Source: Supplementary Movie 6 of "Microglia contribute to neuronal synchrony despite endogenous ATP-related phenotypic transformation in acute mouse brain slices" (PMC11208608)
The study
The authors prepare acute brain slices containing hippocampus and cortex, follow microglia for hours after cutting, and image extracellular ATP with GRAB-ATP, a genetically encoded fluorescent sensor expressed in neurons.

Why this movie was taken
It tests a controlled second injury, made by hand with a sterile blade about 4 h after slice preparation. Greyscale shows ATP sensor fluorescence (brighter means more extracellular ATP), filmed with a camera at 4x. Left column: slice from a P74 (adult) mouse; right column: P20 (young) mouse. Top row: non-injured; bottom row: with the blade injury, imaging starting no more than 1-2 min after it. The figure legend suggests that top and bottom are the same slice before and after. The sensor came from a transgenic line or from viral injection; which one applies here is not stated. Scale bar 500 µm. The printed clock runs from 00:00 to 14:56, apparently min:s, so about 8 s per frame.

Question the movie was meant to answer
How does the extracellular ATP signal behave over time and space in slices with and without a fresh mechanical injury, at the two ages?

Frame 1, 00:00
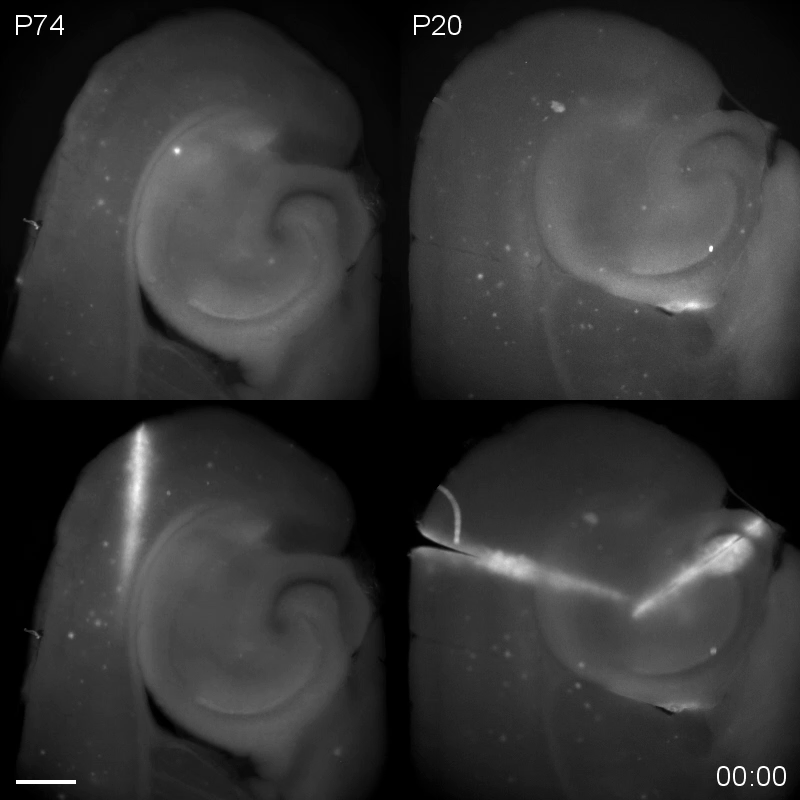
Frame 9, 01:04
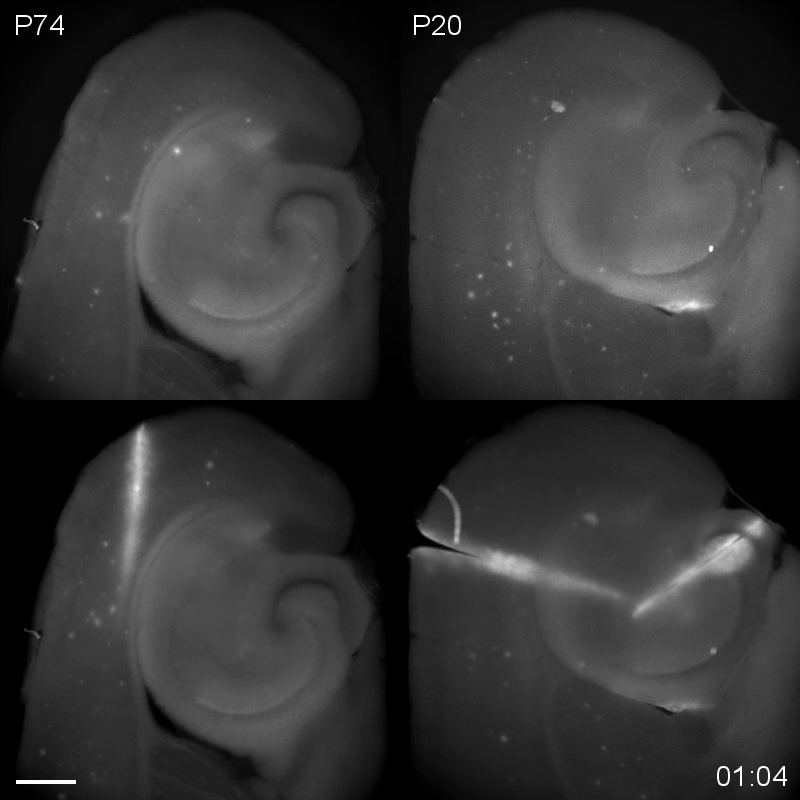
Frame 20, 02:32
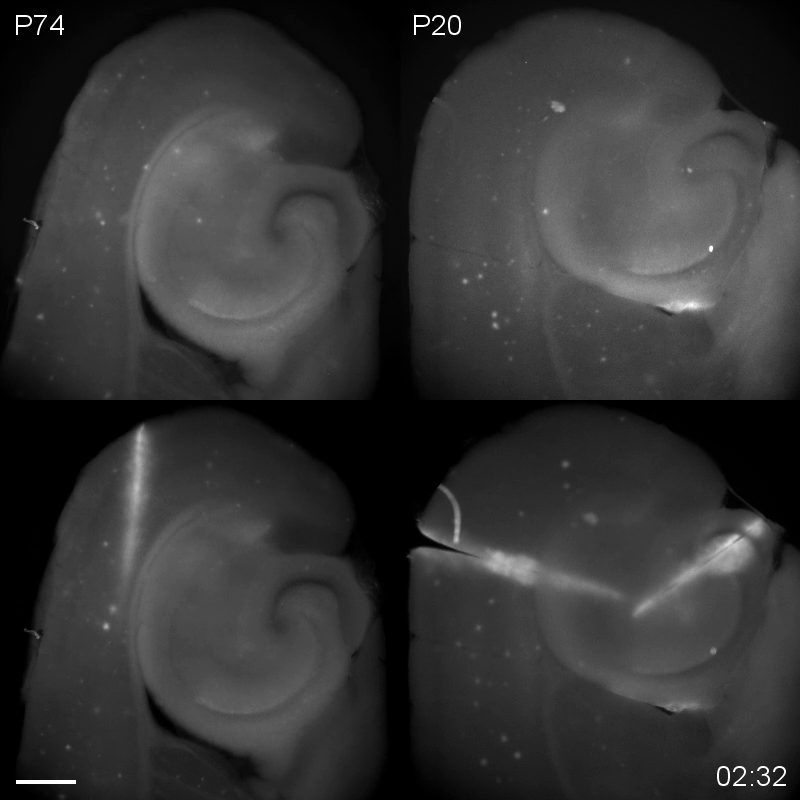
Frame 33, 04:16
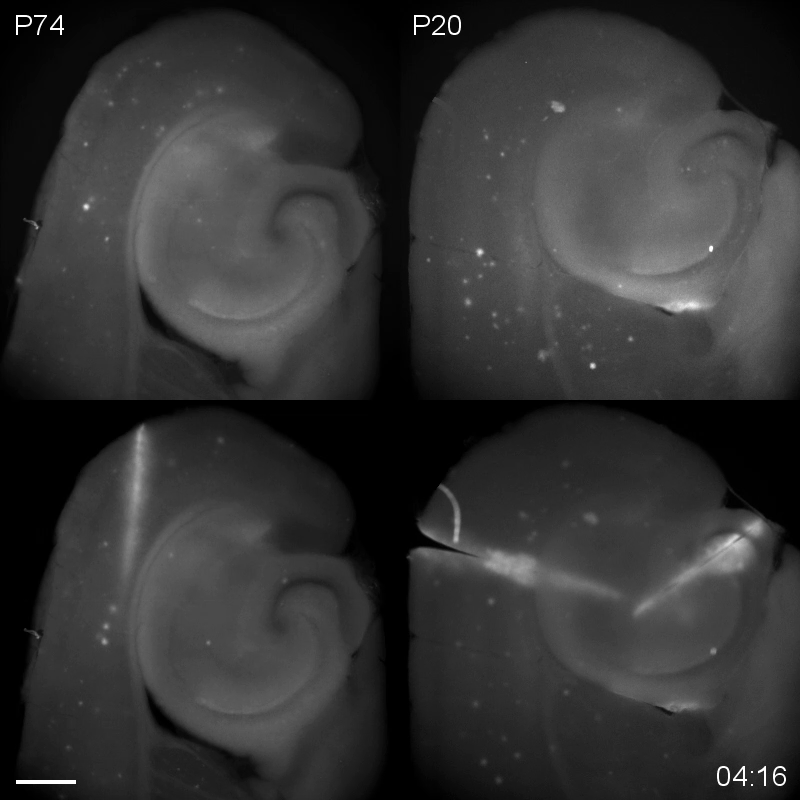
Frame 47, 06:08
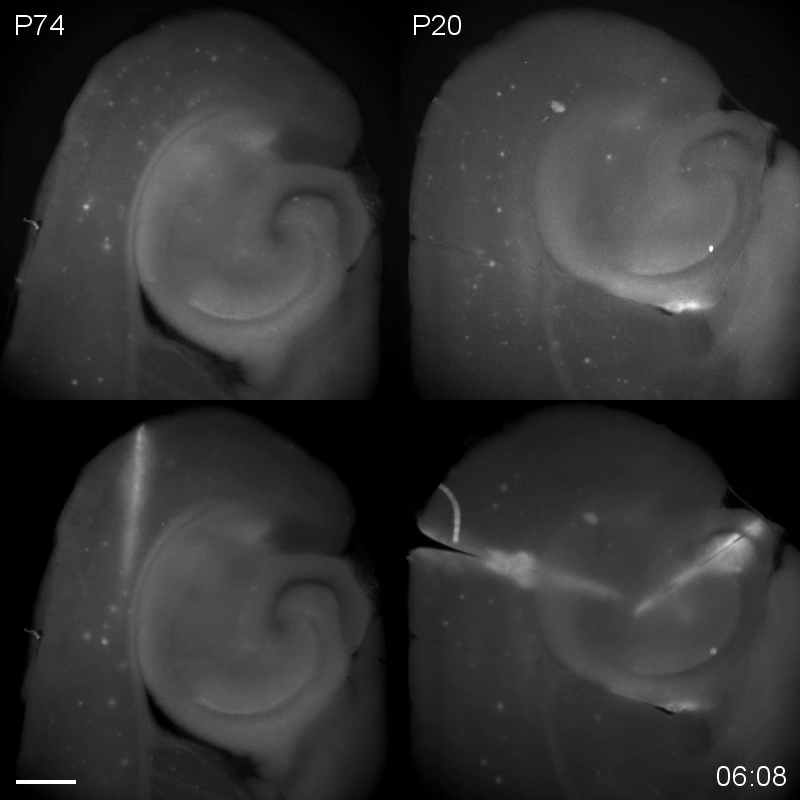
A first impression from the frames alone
Injury-independent local ATP flashes whose lifetimes range from under a minute to several minutes. Seen: compact sites tens of micrometres across appear and fade in all four panels. Some are mostly gone in under a minute (P20 hippocampal border, 09:12 to 09:36), while others in the same cortex glow for minutes. Known: ectonucleotidases and diffusion should clear a single small puff quickly. Inference: the long sites need sustained or repeated release, so there may be two release modes, for example a brief regulated release and a prolonged leak from a failing cell. The background explains ATP from wounds but not this activity without a fresh wound. Lingering stress from slicing remains possible.

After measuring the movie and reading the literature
Brief bursts and minutes-long glows of extracellular ATP
In mouse brain slices with or without a fresh cut, hundreds of cell-sized spots of the signalling molecule ATP light up, some as sudden bursts under half a minute long and some as slow glows lasting minutes, and the source paper already describes brief and long events.

The decisive tests of cause (dead sensor, apyrase, death dye, astrocyte calcium) cannot be run on this movie, and the floor test did not clearly favour two modes. What follows is about kinetics only.

Away from any blade wound the slices are not quiet. Cell-sized spots appear and fade across cortex and, less often, hippocampus: 220 and 362 sites in the uninjured P74 and P20 panels, 174 and 184 in the injured ones, against 12, 15, 18 and 57 control dips. Drift is negligible. The observation is confirmed in all four panels.

Durations range from the frame interval to several minutes; medians are 26 s in uninjured P20 and 78-89 s elsewhere. Brief events mostly jump up within one 8 s frame (156 of 202); long ones almost never rise fast (2 of 176). In both uninjured slices brief spots broaden while fading (24/34 and 83/115) and long spots seldom do (13/55 and 9/52), even when compared after dimming. In injured slices this difference is not shown (p=0.5 and 0.08). A pulse that diffuses away explains the first kind; the second suggests a source that keeps releasing. Sensor kinetics alone cannot explain the long ones, because equally bright brief events coexist in P20. In P74 brief events are dimmer and smaller, as the paper says.

Two discrete modes are uncertain. Two log-normals win strongly in uninjured P20 (delta-BIC 120), moderately in injured P20 (15), weakly in uninjured P74 (4.6) and lose in injured P74 (-11). Yet the short mode lies on the sampling floor, and with that floor modelled two modes improve the fit only slightly and neither model fits well. Regulated release versus leak from failing cells is untested.

Movie 5 shows such events over five hours, and Movie 7 labels flashes and surges. The paper reports the finding directly: focal events without fresh injury, log-normal durations, and a split into faster flashes and slower surges, proposed to reflect different mechanisms or sources. It attributes them to slicing-related, probably astroglial activity, and says the source was not studied. A referee questioned the bimodality. A review describes earlier diverse spontaneous ATP events.

Beyond the paper remains a narrow lead: in one P20 slice, abrupt, spreading bursts as bright as the long glows. Faster imaging and a death dye would test it.

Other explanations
1. A broad continuum of release times whose short end piles up at the 8 s frame/sensor floor. For: fast mode at 12-16 s lies at the simulated floor of about 13-15 s; correlated rise and decay; log-normal parameters in the paper; G only 6 worse than the two-mode model. Against: poor absolute fit (p=3e-6) and a shallow dip at 30-52 s in all four panels. About 60%.
2. Lytic burst or leak from dying cells. For: one-frame onset suits rupture; slices are injured. Against: long events fade, some sites repeat (8, 16, 4, 3 sites), and detected numbers did not rise after the cut (display scaling differs). Rupture for some bursts about 20%; slow leak about 15%. Untested without a dye.
3. One release time stretched by sensor kinetics, clearance or saturation. Against: equally bright brief and long events in the same P20 panel. In P74 brief events are dimmer, so an amplitude contribution there is not excluded. About 5% as full explanation.
4. Drift, codec, debris or noise. Against; 8 of 123 fast P20 peaks next to jump frames and at most 5 in any frame. <3% overall, though P20 injured has many control dips.
5. Non-ATP signal. GRAB-ATP also reports ADP (review). Wholly non-purine <10%.

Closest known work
Nearest: PMC11208608 (source, opened): same events, same brief/long two-class proposal. Left as new: only onset shape and spatial spread measured per event in Movie 6, and that in P20 brief events are as bright as long ones.
PMC10830686 (review, opened): summarises Hatashita 2023 (Glia, not opened), diverse spontaneous ATP events near astrocytes, mostly calcium-independent, with several mechanisms suggested; Wu 2022 (not opened), ~10 um ATP events after LPS in vivo; Pittolo 2022 (not opened). Same: local ATP events without a fresh wound, diverse in form. Differs: sensor on astrocytes, other conditions.
PMC7398694 (ATPOS, opened): evoked propagating ATP wave with a rise of about 2 min, not focal spontaneous events.
PMC7877454 (search hit only, not opened).

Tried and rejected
Lower threshold: 159-405 control dips, replaced by a median-background detector. Integer-frame durations replaced by interpolation; cut zones excluded. First floor simulation used a kernel that was too slow; repeated with a kernel from the 47 fastest P20 events: one continuum and two modes both fit badly, so discrete bimodality was narrowed. Dimming as cause of spread tested and rejected in uninjured panels. Age and injury effects on rates or fast share not claimed. Universal 'fast equals bright' rejected: fails in P74. Searches did not return the primary GRAB-ATP event papers.

